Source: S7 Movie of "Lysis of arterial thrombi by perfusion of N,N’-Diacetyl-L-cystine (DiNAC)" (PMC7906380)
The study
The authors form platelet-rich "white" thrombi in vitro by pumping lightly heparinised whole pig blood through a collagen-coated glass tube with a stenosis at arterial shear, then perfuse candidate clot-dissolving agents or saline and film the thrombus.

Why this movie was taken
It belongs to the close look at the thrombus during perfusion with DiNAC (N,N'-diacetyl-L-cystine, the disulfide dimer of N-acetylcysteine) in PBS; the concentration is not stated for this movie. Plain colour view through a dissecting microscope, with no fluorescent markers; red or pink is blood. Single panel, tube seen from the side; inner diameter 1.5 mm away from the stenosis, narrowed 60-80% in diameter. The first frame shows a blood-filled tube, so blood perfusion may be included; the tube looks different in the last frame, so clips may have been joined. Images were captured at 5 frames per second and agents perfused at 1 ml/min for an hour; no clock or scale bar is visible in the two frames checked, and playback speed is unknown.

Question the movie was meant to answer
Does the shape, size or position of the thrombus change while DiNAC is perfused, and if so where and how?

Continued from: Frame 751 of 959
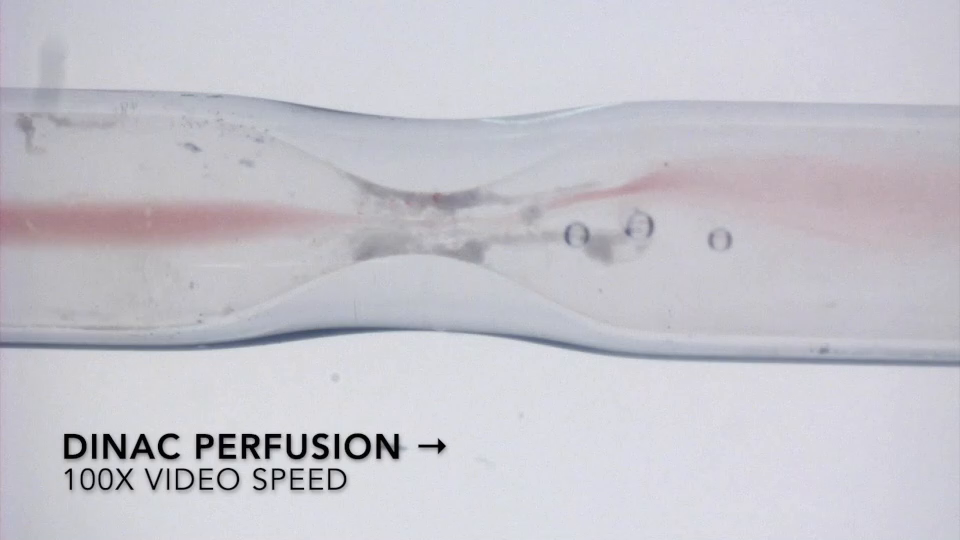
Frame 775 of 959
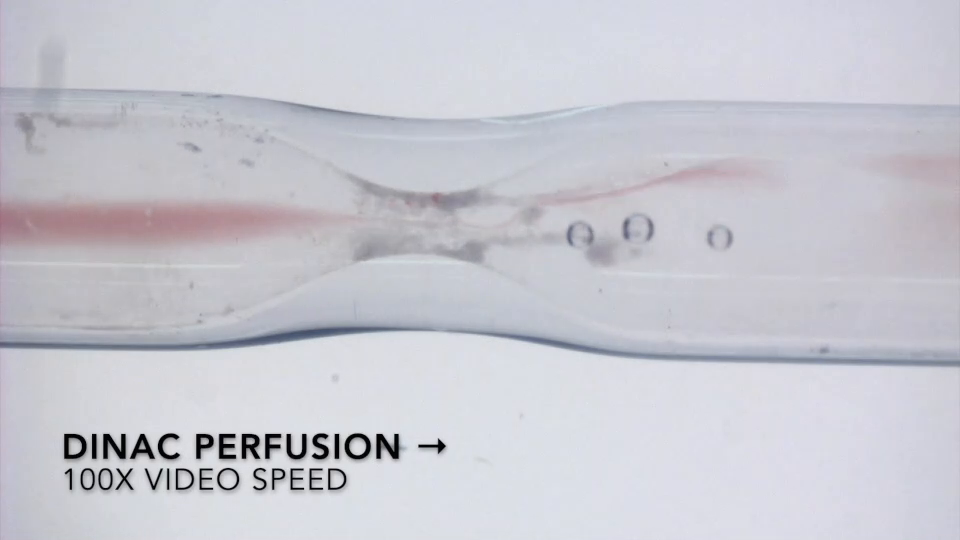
The platelets left in the throat hold their position over this interval, probably about 80 seconds. Both wall deposits, the grey strand to the tethered clump and the finer streamer keep nearly the same shape and place, with no clear piece lost. Any weakening of VWF links by DiNAC is therefore too slow to show here, and the remaining links still withstand the flow.

The red-cell stream leaving the throat changes much more. It runs against one diverging wall, then appears nearer the midline, swings back and finally breaks into separate stretches, while the upstream layer stays steady. The throat therefore probably passes red cells in uneven pulses, or the jet is unstable as it enters the expansion. Fluid should cross this view in under a second at 1 ml/min, so frames seconds apart cannot trace the swing itself.

Because the streamers barely move, my earlier idea that their shifting drives these swings is weakened; pump pulses or the lingering bubbles could do so instead.

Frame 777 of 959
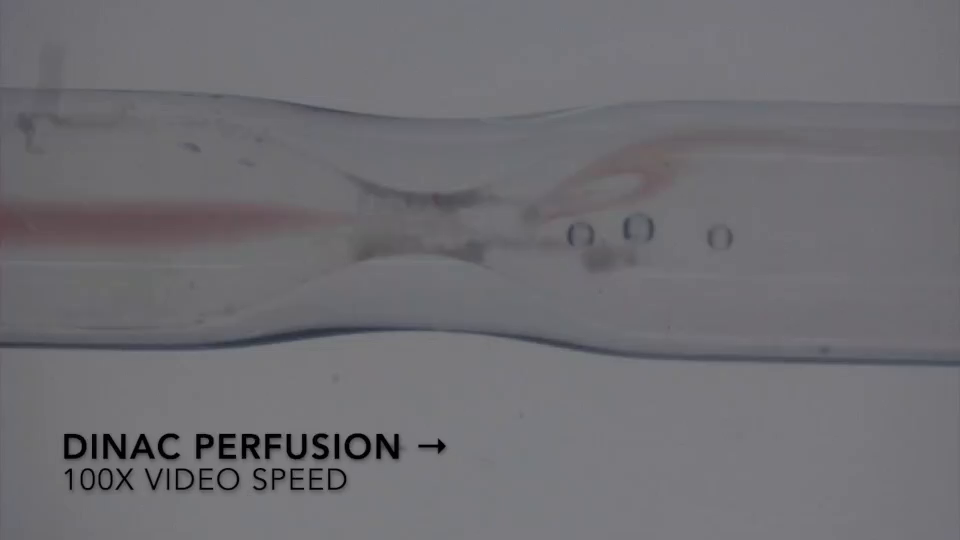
The remaining thrombus stays anchored while the red cells leaving it are redistributed. Both wall deposits, the strand and the fine streamer from the opposite wall keep their places over probably about seven seconds. The tethered clump moves slightly, by about 3% of the wide tube's diameter, away from the side where the red cells leave, while the bubbles beside it stay still. Platelet and VWF links are therefore still holding, although the whole image darkens, so a small loss could be missed.

Beyond the throat, the broken stream of red cells becomes a loop around a clear centre, with a tail along the same diverging wall. This probably marks a recirculating eddy beside the jet, which carries red cells back and briefly keeps them near the exit. The upstream red-cell layer hardly changes, so a sudden surge is unlikely.

At 1 ml/min of PBS, I estimate a Reynolds number of only about 50 in the throat, perhaps twice that where thrombus narrows it. Spontaneous jet instability, which I suggested earlier, is therefore less likely than pump pulses or small movements within the thrombus. The loop reports fluid mixing, not thrombolysis by DiNAC.

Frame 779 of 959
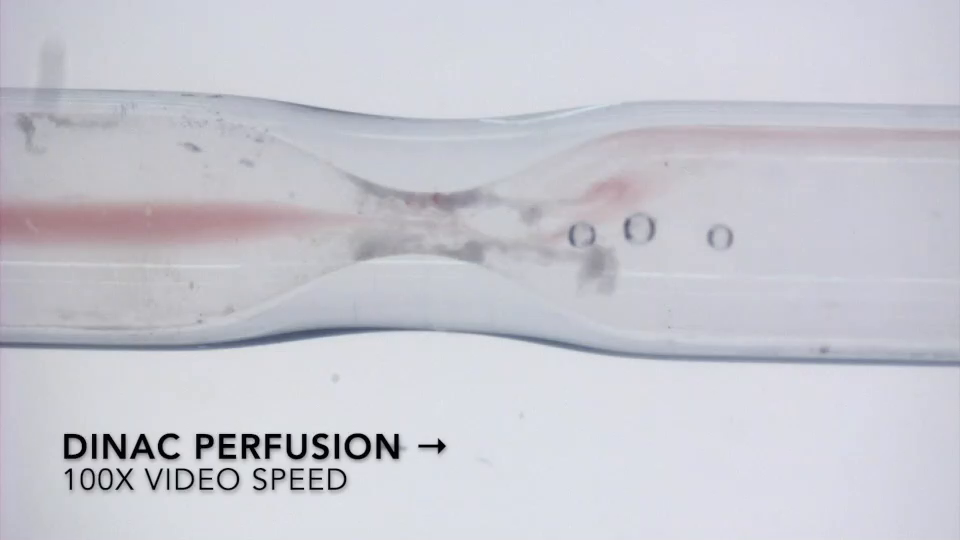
The thrombus remains anchored at its base, and the returning brightness confirms that no large piece was lost while the image was dark. Its tail, however, now swings: the tethered clump turns and hangs farther away from the side where the red cells leave, its outer edge shifting by about a tenth of the wide tube's diameter over probably seven seconds, and the strand tilts with it. The bubbles beside it do not move, so this is motion of the tail and not of the tube or bubbles. A flexible tether swaying in an altered outflow explains it best. Both throat deposits and the finer streamer persist, so neither release of platelets nor new weakening by DiNAC is evident.

The red cells beyond the throat have lost their loop, leaving a short patch near the exit and a thin band along the same wall downstream. The loop was therefore a passing pattern, perhaps from one pulse of outflow or an eddy briefly marked by red cells, so it is weak evidence for a steady recirculating eddy. The upstream layer still tapers into the throat almost unchanged, so red cells probably continue to be drawn through slowly.

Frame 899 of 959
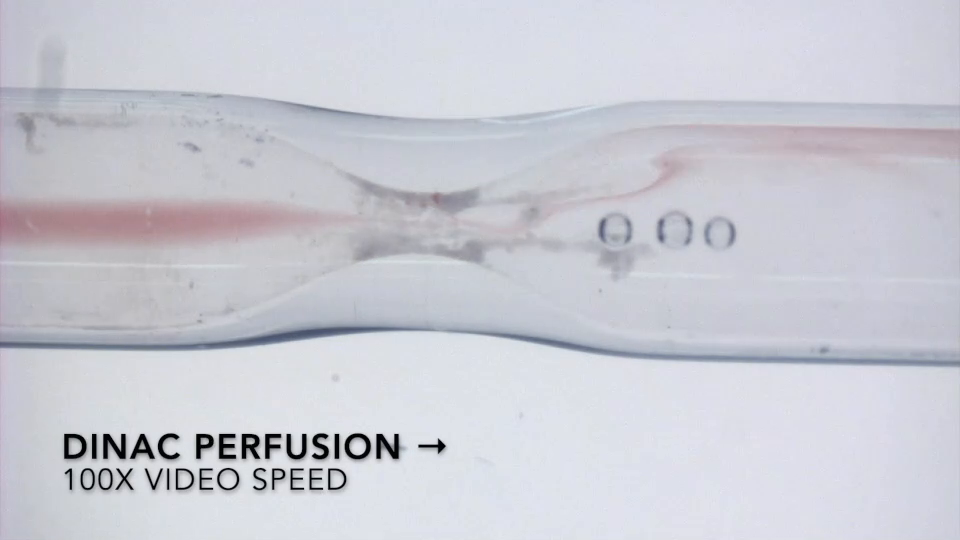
The thrombus keeps its anchorage in the throat while its downstream strand bends and straightens with the changing outflow. The strand and clump first tilt toward one diverging wall, then swing back toward the midline. The clump ends about a tenth of the wide tube's diameter farther downstream, without visibly detaching. Platelet and VWF links therefore still hold; loosening by DiNAC could let the tether extend, but uncoiling under drag would look the same.

Red cells pool beyond the throat, switch toward the wall to which the strand tilts, pool again, then clear into a thin stream that returns to the other side. Strand and outflow thus move together, so I dismissed that link too readily, though which drives the other is unclear. As the pool clears, two bubbles also advance, suggesting a change in flow; one beside the clump might be pushing it.

The wall deposits show no clear major loss over this interval, probably 6–7 minutes, so a mobile tail on a fixed base describes the thrombus better than continued dissolution.

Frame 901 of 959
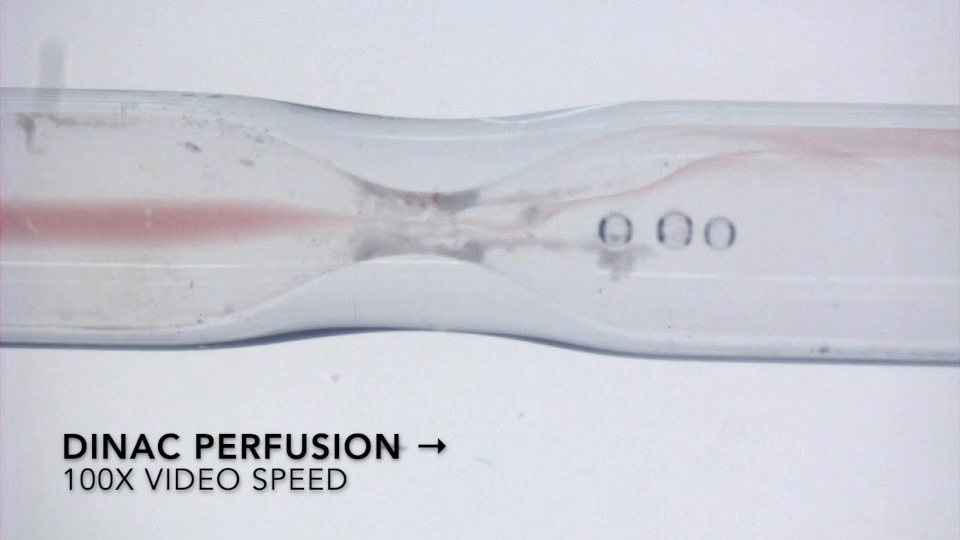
The thrombus holds still while the red cells leaving it change course downstream. Over probably about seven seconds, both throat deposits, the strand, its tethered clump and the finer streamer keep their places, so VWF and platelet links show no new failure that could be credited to DiNAC.

The thin red-cell stream still leaves the throat past the same grey tissue at the exit, in nearly the same direction. Farther on, its hooked end has gone, and the stream now sweeps smoothly into the red-cell band along that wall. The hook was probably red cells rolled up by a small pulse or by slower fluid at the wall, then carried off.

I earlier said strand and outflow move together; here the outflow bends differently without the strand moving, so the link is at most partial. The residual thrombus may set the exit direction, while fluid mixing shapes the rest. The three bubbles also stay put, arguing against a strong surge.

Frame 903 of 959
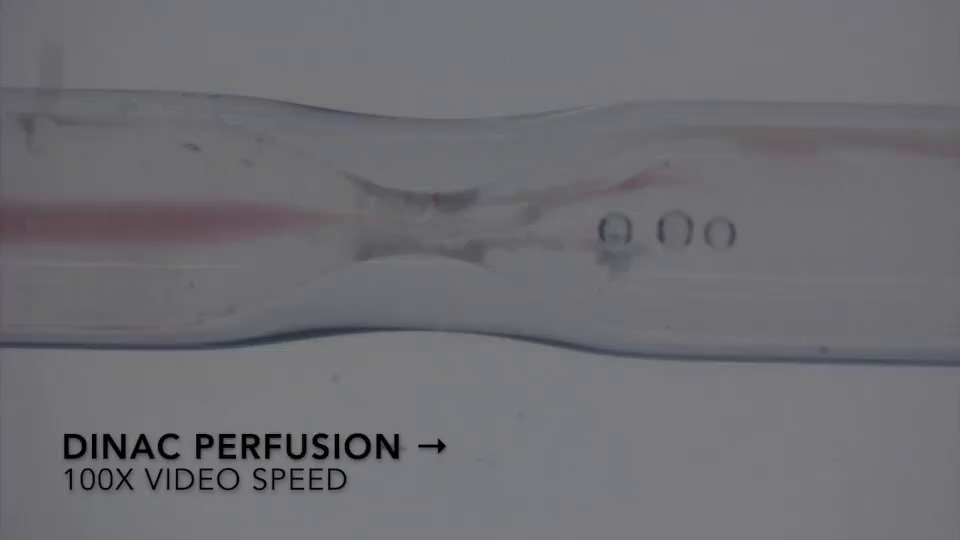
The remaining thrombus stays anchored, while the red cells leaving it change from a continuous stream to a separate packet. Both throat deposits, the strand with its tethered clump and the finer streamer keep their places over probably about seven seconds. Platelet and VWF links therefore show no new failure attributable to DiNAC. The image darkens sharply, so the fading of small pale deposits cannot be read as loss.

Beyond the exit, a short, denser patch of red cells now ends before reaching the band along the diverging wall. Dimming could hide a thin connection, but the patch itself has a new shape and lies closer to that wall, so the outflow has probably changed. Red cells may be leaving in uneven pulses, or a small shift within the throat may have redirected them.

The upstream red-cell layer still tapers into the throat and the bubbles stay put, making a large surge unlikely. This is washout through a persistent thrombus, not evidence of further lysis.

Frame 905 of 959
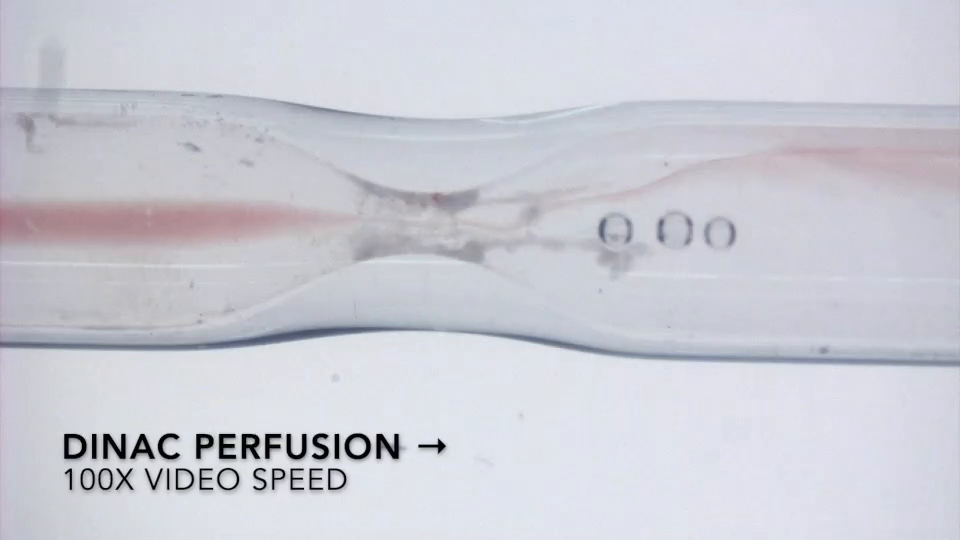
The thrombus remains anchored, and the red cells again leave it as a continuous thin stream. With brightness restored, both throat deposits, the strand with its tethered clump, the finer streamer and the small grey deposits upstream are all still in place. The fading in the dark frame was therefore not platelet loss, and VWF and platelet links show no new failure over probably about seven seconds of DiNAC.

A fine thread of red cells now winds through the throat, passes the grey tissue at the exit and curves smoothly into the band along the diverging wall. This shows that a narrow path persists between the deposits, still draining the upstream red-cell layer. The separate packet was brief, so a lasting shift of thrombus within the throat, which I had allowed for, is now unlikely.

The earlier loop also fell in a dark frame. The same one-frame dimming recurs many times in the study's saline movie, usually without an unusual change in outflow, so it is probably a lighting or camera fault and should not be read as a disturbance of the flow.

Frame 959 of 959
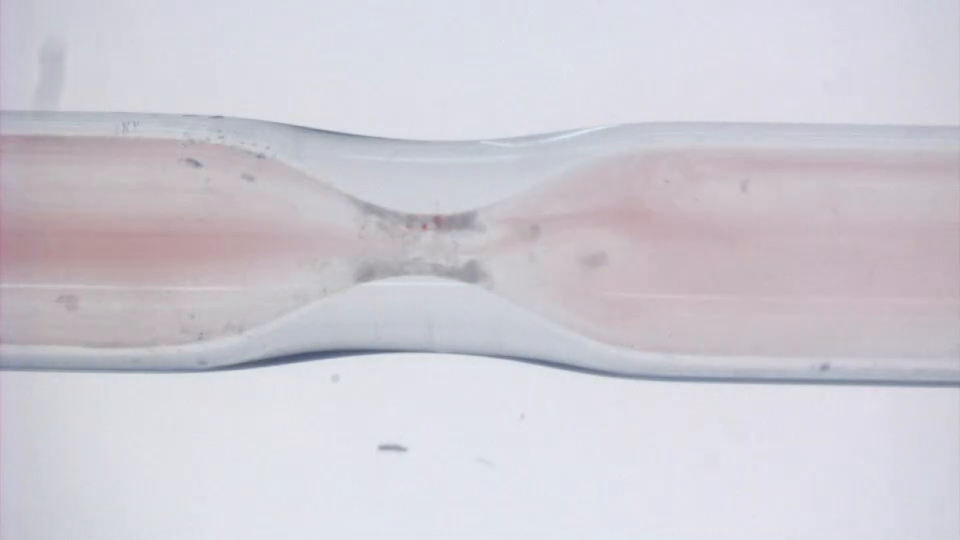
The thrombus loses its downstream tail, while its base stays anchored to both throat walls. The strand, tethered clump and bubbles persist at first, then disappear between two closely spaced views, leaving one small grey clump near the exit. In the same step the upstream red-cell layer bends and begins to wash away, and the tube shifts only afterwards, so a flow surge probably tore the tail off, perhaps during handling. Dark grey pieces then show at the far downstream edge of the view, as expected if the tail or parts of it had just been carried there. DiNAC could have weakened its VWF links beforehand, but this abrupt loss does not show it.

As the label fades, dark outlines along both walls and a blood slug downstream suggest that a long air bubble fills the tube. A similar air–liquid boundary appears at the end of the saline movie, so this is probably part of ending the run. Diluted red cells then return on both sides, and a second grey piece appears in the expansion. The base survives even that probable interface, showing firm attachment. With a paler central gap, the thrombus ends trimmed and probably partly reopened, but not dissolved.

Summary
Times assume 30 frames per second at the labelled 100x; that rate makes the study's saline perfusion about an hour, as stated. In this system, VWF on collagen unfolds under high shear and catches platelets through GPIb; αIIbβ3 then links platelets together (PMC6863762). The movie shows where the mass forms, not the molecules. Blood first filled a smooth throat. After a lag, tufts grew at the throat by about 7 minutes (frame 123), and by about 19 minutes (frame 341) they had become a deposit on both walls. The DiNAC label appeared by about 20 minutes (frame 361). As blood thinned, grey clumps came into view at the exit (391). By about 28 minutes (frame 511), the lining had split into clumps and pieces had been carried downstream. A surge at about 30 minutes (537) moved more. From about 35 to 50 minutes, wall deposits stayed put while a tethered tail stretched and swayed. The tail then vanished within seconds (929 to 931), probably torn off by a surge near the end of the run. At about 53 minutes (frame 959), both wall deposits remain, with two small grey pieces downstream.

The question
Yes: the thrombus changed shape, size and position while DiNAC was perfused, mainly at its downstream end. Between about 447 and 481 its lining separated into clumps, and pieces stretched into the expansion and left. By 751 the remaining end formed strands, and by 899 the clump hung slightly farther downstream. The wall deposits stayed in the throat throughout, with a clearer central gap (511, 779, 959). Size is answered only in part: the throat also paled in the saline movie, where the thrombus kept its outline, so paling alone is not loss. The saline thrombus did not break into clumps or trail strands like these, and another DiNAC movie lost nearly all its throat deposit. This favours a DiNAC effect, but these are single tubes, and surges and bubbles also acted here. Tail loss after 905 should not be credited to DiNAC.

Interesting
1. The wall base outlasted the downstream end (511 to 959), although the throat should have the highest shear. Platelets there may be more tightly packed or held by collagen. I am confident of the pattern, not the cause. Sections stained for VWF, platelets and fibrin, with DiNAC and saline compared, would test it.

2. A clump stayed linked to the base by a strand that bent and straightened (751 to 905), once swinging about a tenth of the tube's diameter in seconds (777 to 779) while nearby bubbles stayed still. VWF fibres could form this flexible tether, but platelets or fibrin could too. Tethering is fairly sure, composition unknown. Fluorescent anti-VWF and anti-fibrin antibodies, with flow steps to measure recoil, would tell.

3. A small red spot persisted in one wall deposit from about 391 to 959, after most surrounding blood had cleared. Red cells may be trapped in a pocket that fluid, and perhaps DiNAC, penetrates poorly. I am moderately sure it is the same spot, less sure it is inside the thrombus. Confocal imaging with labelled red cells and a small fluorescent tracer would test this.

